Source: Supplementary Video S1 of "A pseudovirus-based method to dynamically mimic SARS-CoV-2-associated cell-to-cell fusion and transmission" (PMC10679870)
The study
The authors work with human cell lines in culture and a SARS-CoV-2 spike pseudovirus, to study how spike-bearing cells and virions interact with cells carrying the receptor hACE2 without needing live virus. HEK293FT cells are co-transfected with psPAX2, pCDH-sfGFP and a spike-expressing plasmid, so that they make spike-pseudotyped virions and are GFP-positive.

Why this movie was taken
It is the live recording of the basic assay. About 24 h after transfection, producer 293FT cells were made into single cells, mixed with 293T cells expressing hACE2 at about 1:500, and seeded in a 29-mm dish. Green is sfGFP, initially from the producer cell; the hACE2 cells start unlabelled and are seen only in the grey transmitted-light image. Single panel, green overlaid on grey, with black side borders. Olympus SpinSR live imaging, one image every 5 min for 15 h in total. No clock or scale bar is visible in the frames supplied; the spike variant is not stated for this movie.

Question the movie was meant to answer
What happens over time to a single GFP-positive producer cell and the hACE2-expressing cells around it?

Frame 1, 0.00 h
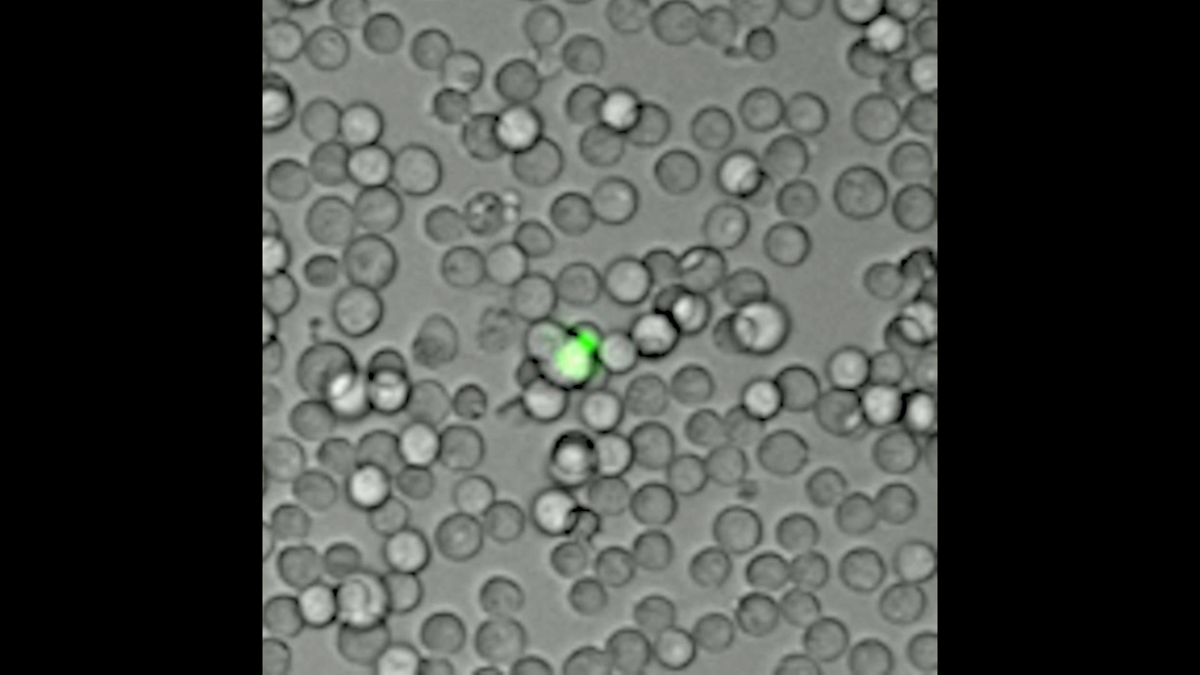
The system is a receptor-ligand encounter between two kinds of human kidney cell. The producer 293FT cell makes lentiviral particles from psPAX2 and pCDH-sfGFP, fills its cytoplasm with sfGFP, and should carry spike both on its virions and on its own plasma membrane. The far more numerous 293T cells display hACE2. From other work, spike that binds ACE2 and is proteolytically activated refolds and pulls two membranes together, whether virion to cell or cell to cell. sfGFP can therefore reach neighbours in two ways: through a fusion pore, which mixes cytoplasm within minutes, or by transduction, which needs reverse transcription and new expression and usually takes many hours. The speed and pattern of spread should help separate them.

For now the cells are freshly seeded: nearly all are still round and smooth-edged, without the flattened shape of adherent 293 cells, and some sit on top of others. GFP is confined to one small cluster, in keeping with the sparse 1:500 mixing, and the producer already touches several unlabelled cells, so spike and hACE2 can probably meet. Its signal has a rounded part and a brighter, irregular part beside it; overlapping cells, a second producer or early fusion could each explain this, and one frame cannot decide. No enlarged, multicellular body is evident.

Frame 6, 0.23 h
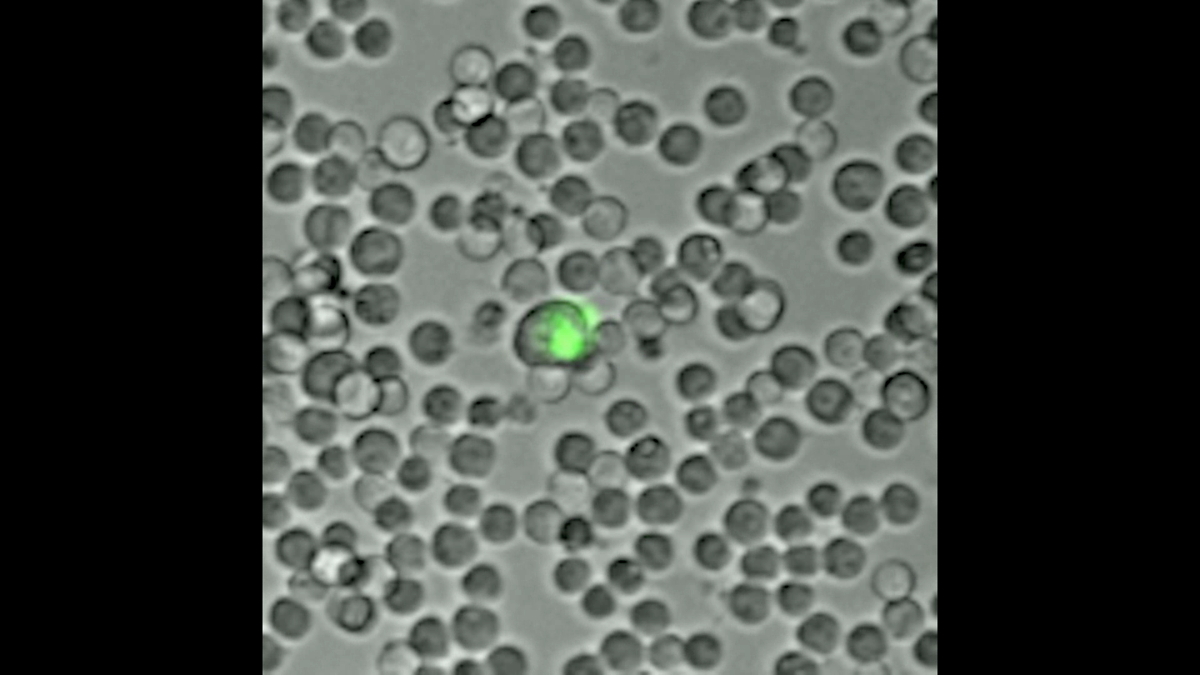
The producer cell has probably fused with unlabelled neighbours to make the first syncytium. The separate outlines beside it give way, mostly in a single step midway through the interval, to one smooth contour about one and a half times as wide as nearby cells, suggesting that several cells have merged. sfGFP now extends weakly into the formerly unlabelled side. Minutes are too short for transduction and new expression, but suit spike on the producer's membrane engaging hACE2, opening a fusion pore that widens until the plasma membranes become continuous and round up together.

Mixing looks incomplete: sfGFP remains concentrated on the producer's side, perhaps because pores are still widening or because nuclei and crowded organelles slow its spread. A dimmer patch at the edge may be a separate cell or fragment. Focus also shifts, so overlapping cells could contribute, though the shared contour persists. Cells away from the producer remain round and unlabelled, so the change is local to contact with it.

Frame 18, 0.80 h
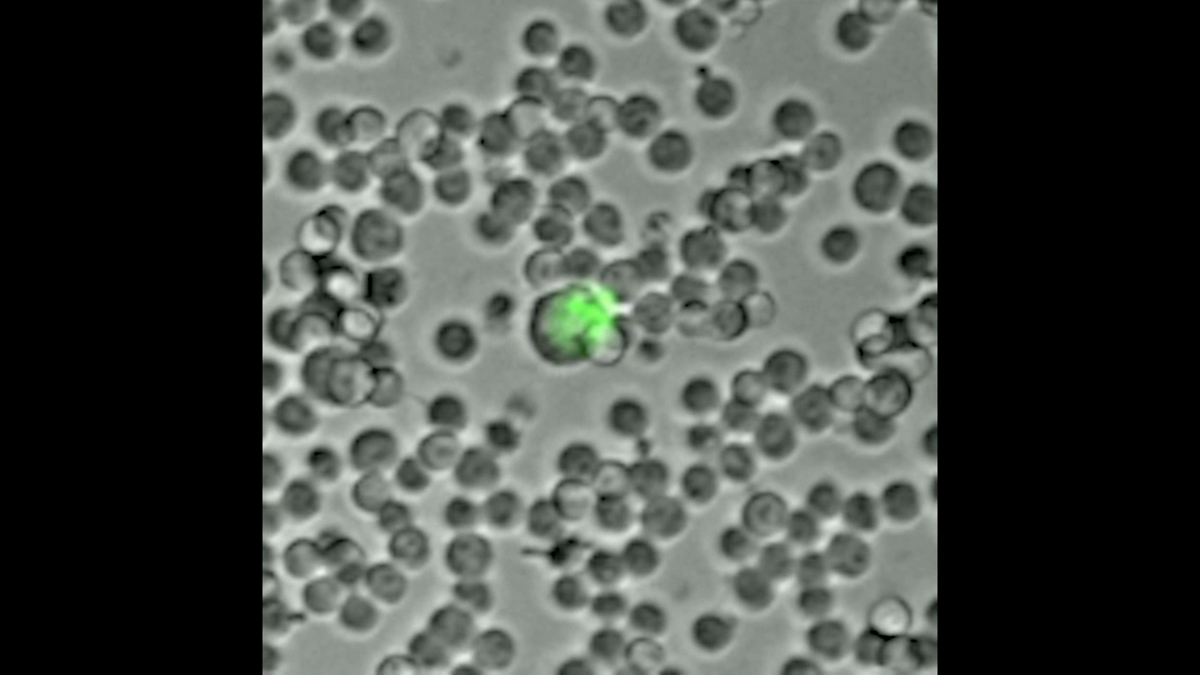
The syncytium probably takes in another neighbour. Of the pale, rounded cells touching its lower edge, one keeps its outline until about 0.5 h, then loses it over the next frame or two as the shared body bulges into that place and rounds up again, ending visibly broader. Engulfment of the outline by spike-hACE2 fusion fits; the cell slipping underneath is less likely, given the enlargement. A second neighbour still has its own contour, so contact alone does not ensure immediate fusion. Spike density, activation or pore opening may be limiting.

sfGFP now reaches more of the body but stays patchy and strongest on the producer's side. Free sfGFP should cross a cell this size in seconds to minutes and enter nuclei, so my earlier explanation of slow spread past nuclei now looks weak. Leftover membrane partitions, narrow pores or differences in thickness and focus are likelier. Distant cells remain round and unlabelled, which still favours contact-dependent spread.

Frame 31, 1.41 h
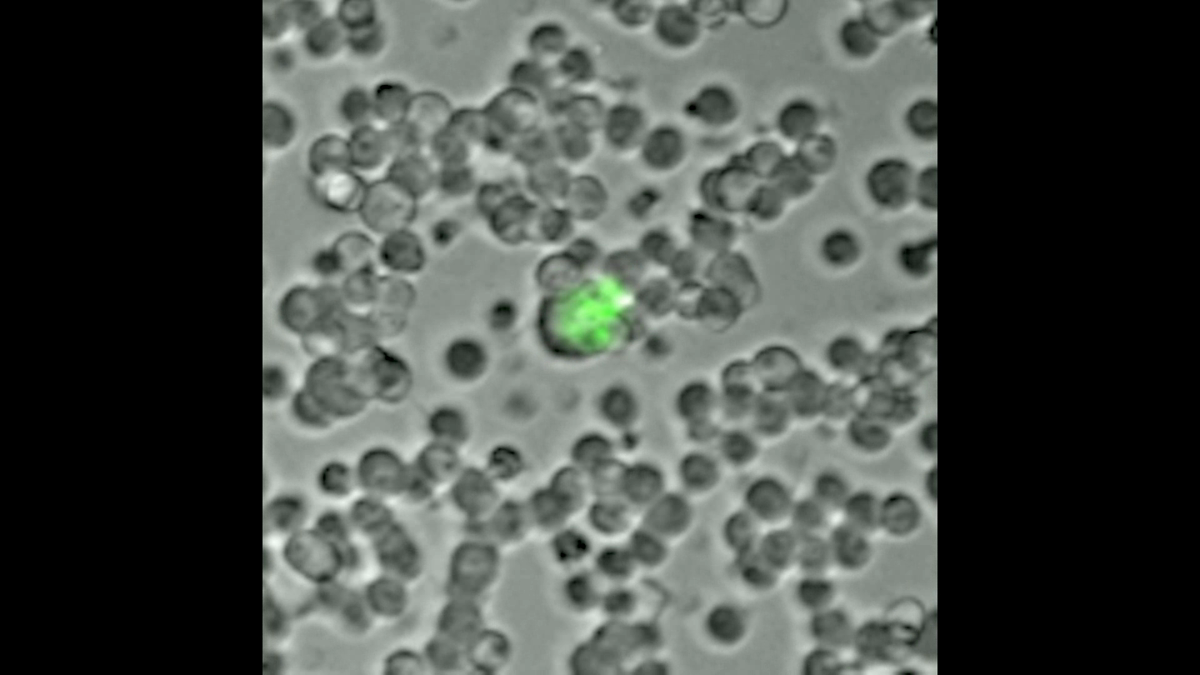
The syncytium seems to pause for most of this interval, then perhaps takes in one more cell. The pale neighbour that kept its contour after earlier contact is still distinct until about 1.31 h. By 1.41 h its outline has largely faded and sfGFP reaches further toward it, which suggests fusion, though a single frame cannot exclude the cell shifting underneath. Other cells touching the upper side remain separate and unlabelled, so contact still does not guarantee fusion. sfGFP remains patchy within the shared body.

Meanwhile the unlabelled 293T cells gather into tighter clumps, probably through cadherin adhesion as they settle. In a pile away from the syncytium, bright cells lying on top sink into the group, and its edge becomes irregular and ruffled from about 1.1 h, perhaps as cells begin to spread. Outlines blur there without any sfGFP, so lost borders alone are weak evidence of fusion; my 0.80 h inference rests mainly on enlargement of the labelled body.

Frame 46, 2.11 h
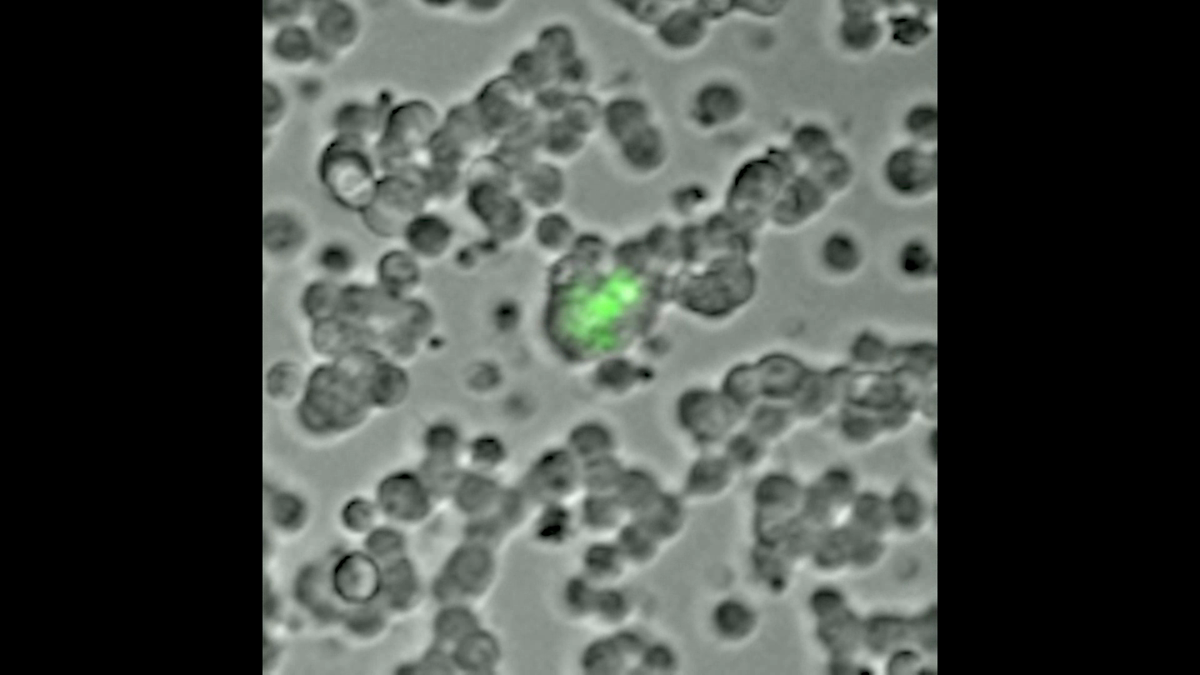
The syncytium draws its right-hand neighbour into its outline, but sharing of cytoplasm is not shown. At 1.41 h that neighbour still has its own round contour; from about 1.78 h the contour blurs, and by 2.11 h the body looks broader there. Yet this new flank carries almost no sfGFP and the labelled area hardly changes, so adhesion, overlap or a pore still too narrow to pass much sfGFP fit as well as full fusion. Total signal falls only slightly, by about 7%, while focus softens, so dilution into a new partner is not evident. An upper-left neighbour is also losing its border, less decisively, while the cell above it stays distinct. A small cell has drifted up against the lower edge, making a new contact.

Nearby, several unlabelled cells draw into one compact lump from about 1.6 h and hide their borders. It abuts the syncytium's cell chain but shows no sfGFP, so adhesion-driven compaction is likelier than joining the syncytium. Elsewhere two dark cells keep changing ragged shape, perhaps blebbing as they die; neither is labelled.

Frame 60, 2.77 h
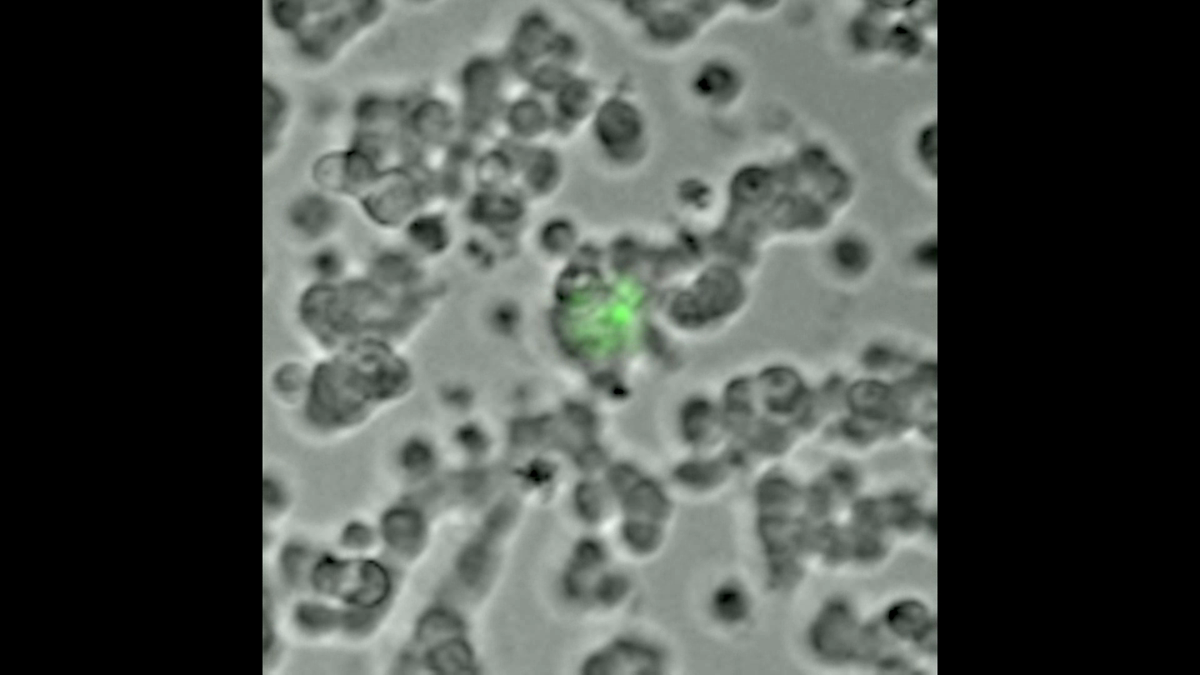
The syncytium seems to even out its sfGFP rather than grow. Its right flank, almost label-free at 2.11 h, brightens at least twofold by 2.77 h while the opposite side dims, as expected if cytoplasm mixes slowly into a partner there; bright producer cytoplasm shifting within the body would look similar. The total signal falls by nearly a fifth as the whole field loses focus, so the fading and the fine mesh, with one brighter focus on the upper right, need not mean dilution; bleaching may contribute. The gaps could be vacuoles or crowded organelles, but nuclei are unlikely because free sfGFP enters them. The upper-left neighbour again shows a round, dark-rimmed outline, so my 2.11 h suggestion that it was losing its border now looks weak. The small lower cell has been drawn tight against the syncytium and tapers from it, yet carries no visible sfGFP: adhesion without demonstrated fusion.

Around it, unlabelled 293T cells are beginning to attach and spread. One strand elongates into a spindle and a nearby group turns flat and angular from about 2.5 h, while the chain joining them thins, probably under cell traction. A ragged, spiky cell, probably dying, shifts into that junction. The compact lump beside the syncytium shows separate lobes again, supporting adhesion over fusion there.

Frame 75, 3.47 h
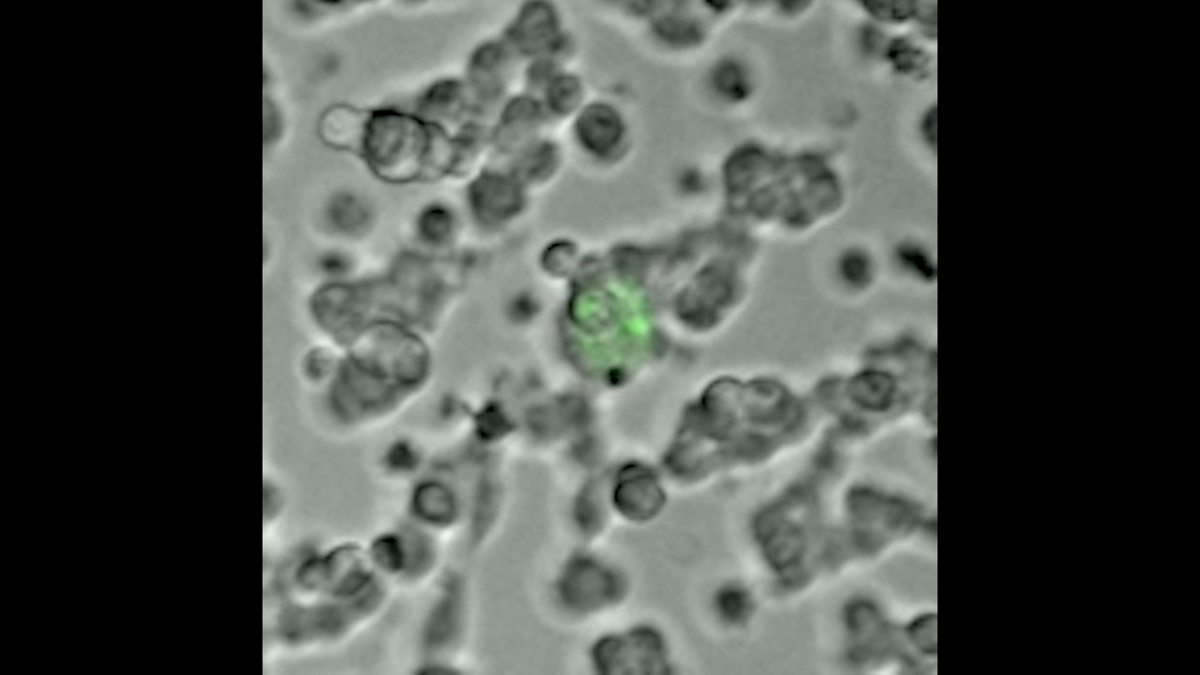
The syncytium probably connects with its upper-left neighbour, the cell that had kept a dark-rimmed outline despite long contact. That outline encloses little sfGFP at 2.77 h; signal enters it by about 3.00 h, strengthens, and fills much of it by 3.47 h, when the round contour sits farther inside the labelled body. This suits a fusion pore admitting cytoplasm before the partner loses its shape, but labelled cytoplasm sliding under or over the cell, or a vacuole there, could look similar. The combined body rounds up without clear growth, as expected if a neighbour already pressed against it is incorporated. The small lower cell shrinks to a dark knob on the edge without visible sfGFP, perhaps dying rather than fusing.

Unlabelled 293T cells keep spreading and pulling: the group at lower right becomes angular, and the chain toward the upper-right cluster thins almost to separation. In the left-hand clump a pale, smooth, rounded cell becomes prominent, perhaps swelling or riding up, but without sfGFP there is no evidence of spike-driven fusion.

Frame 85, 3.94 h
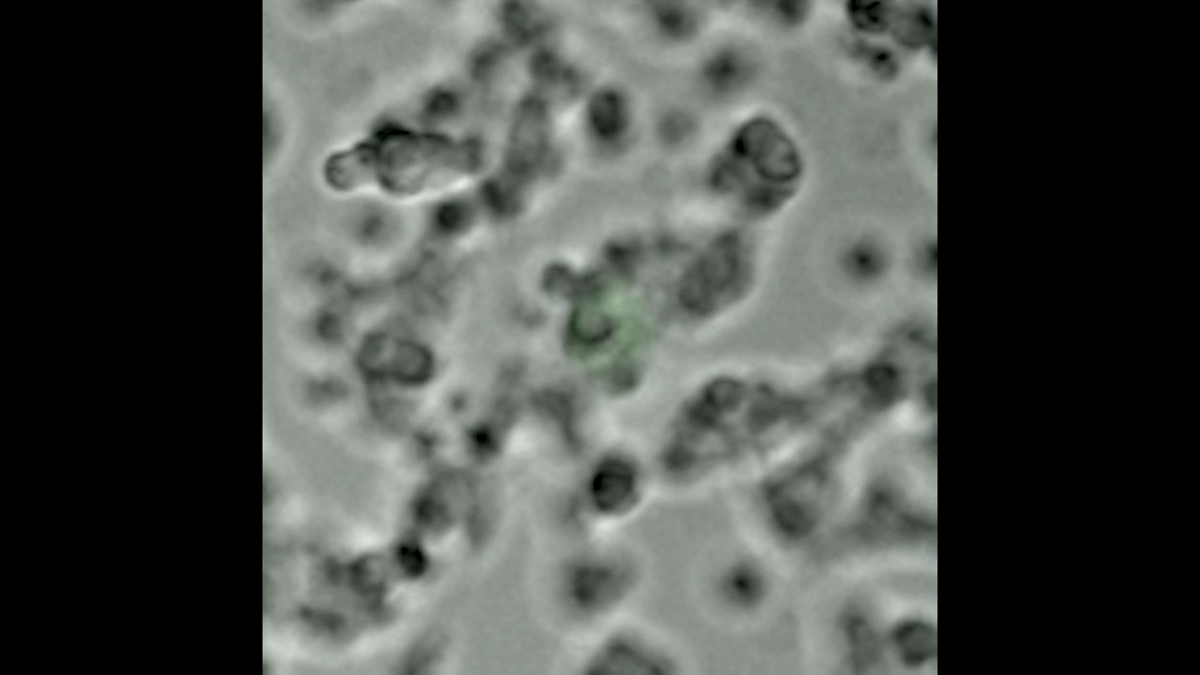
The syncytium gains no clear volume or new labelled partner, so it seems to pause. The round contour within it persists long after sfGFP appeared there, and at 3.94 h holds less signal than the cytoplasm beside it. An expanding fusion pore should erase such a border, so my 3.47 h connection with the upper-left neighbour now looks less secure: an overlying cell or a vacuole is as likely. The late fall in sfGFP coincides with defocus across the field, so it is not evidence of lysis.

In the left-hand clump, the pale rounded cell probably divides rather than swelling: it elongates, then by about 3.70 h pinches into two similar lobes, each with a round internal body by 3.84 h. Mitotic rounding and cytokinesis fit this pace, though two overlapping cells remain possible. The upper-right cluster rounds up from about 3.80 h, perhaps because its thinning link toward the syncytium's chain is giving way. Neither shows sfGFP.

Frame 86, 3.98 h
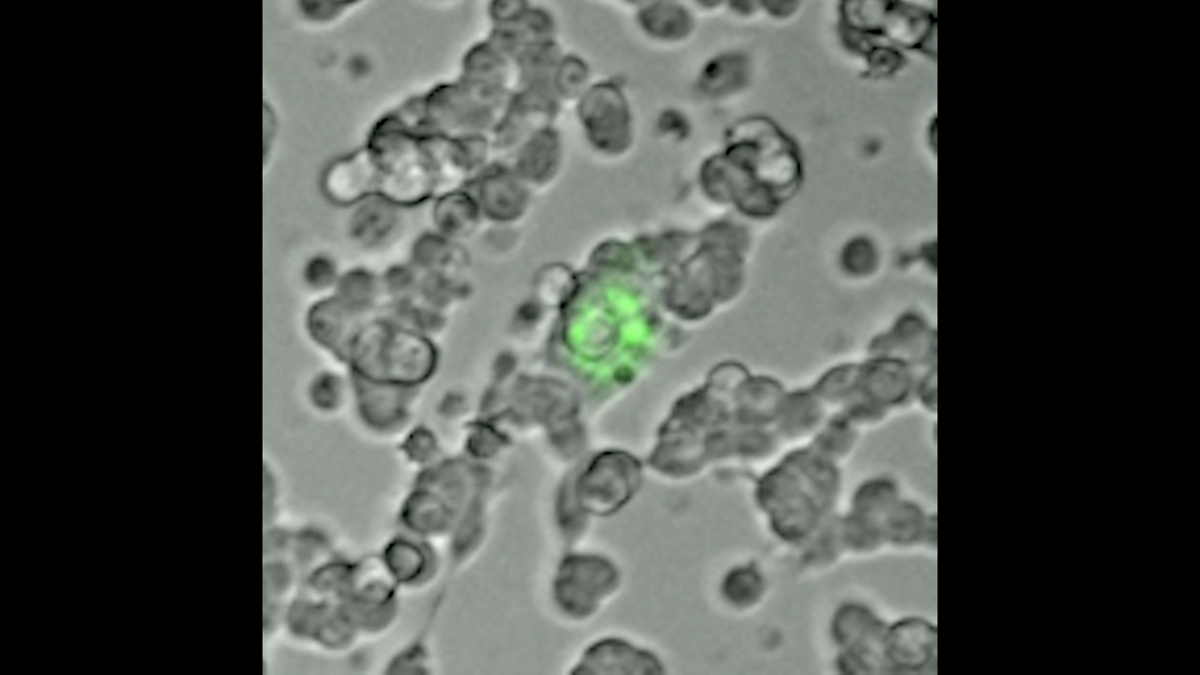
The syncytium probably did not change much in these few minutes. Renewed focus shows that it has kept a substantial pool of sfGFP, which argues against gross membrane rupture. Cells sharpen across the whole field as the signal returns, so this is not new expression or sudden fusion, and much of the fading over the previous two hours was lost focus. The labelled area now exceeds that seen at about 1.7 h, when focus was similarly sharp, so growth may have been hidden meanwhile.

Within the body, bright sfGFP surrounds a round, sfGFP-poor compartment and other gaps. A vacuole, or an unfused cell above, below or enclosed by the syncytium, fits better than a nucleus, which free sfGFP should enter, and this further weakens the fusion proposed at 3.47 h. The cell on the upper edge carries faint signal, perhaps early transfer or glow from its bright neighbour. The pale upper-left cell and the lower dark knob remain unlabelled despite contact.

In the left-hand clump, the probable daughters lie pressed together within a nearly continuous outline, so division remains plausible but unproven.

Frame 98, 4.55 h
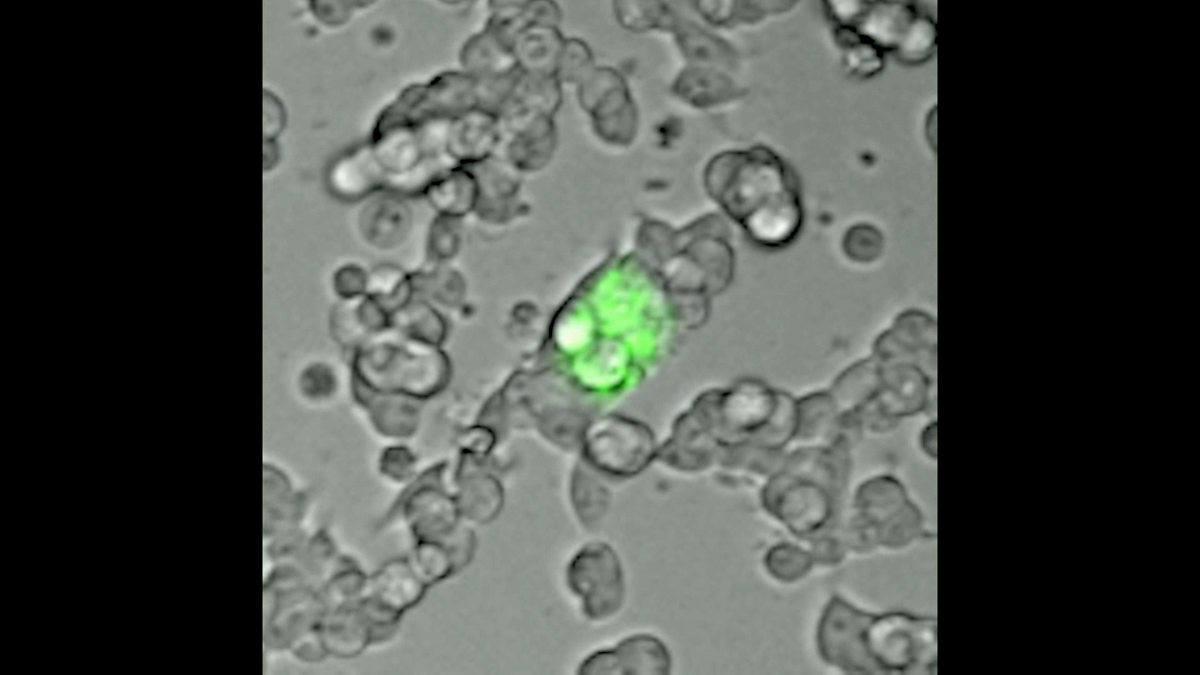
The syncytium probably incorporates the cell on its upper edge, while the pale upper-left cell is drawn over its margin. sfGFP strengthens in the upper cell by 4.08 h and fills it by about 4.17 h, while its bulging border merges into a longer, smooth contour. Its brightness rises from about 0.4 to 0.7 of that in the body's centre, so sharper focus alone does not explain the gain; a fusion pore that opens and then widens does, and the faint signal at 3.98 h may have been early transfer.

The pale cell narrows against the edge at 4.08–4.17 h, then disappears outside it. By 4.27 h a bright, rounded spot lies just inside the same edge, and it becomes more distinct by 4.55 h. This is probably that cell riding over or under the syncytium; a new vacuole is less likely, and fusion is not shown, because its own rounded form persists. The older round compartment also persists.

The unlabelled flat group below draws into a straight edge continuous with the syncytium's margin, probably under traction, but gains no clear sfGFP: adhesion without demonstrated fusion. The probable daughters in the left-hand clump remain together.

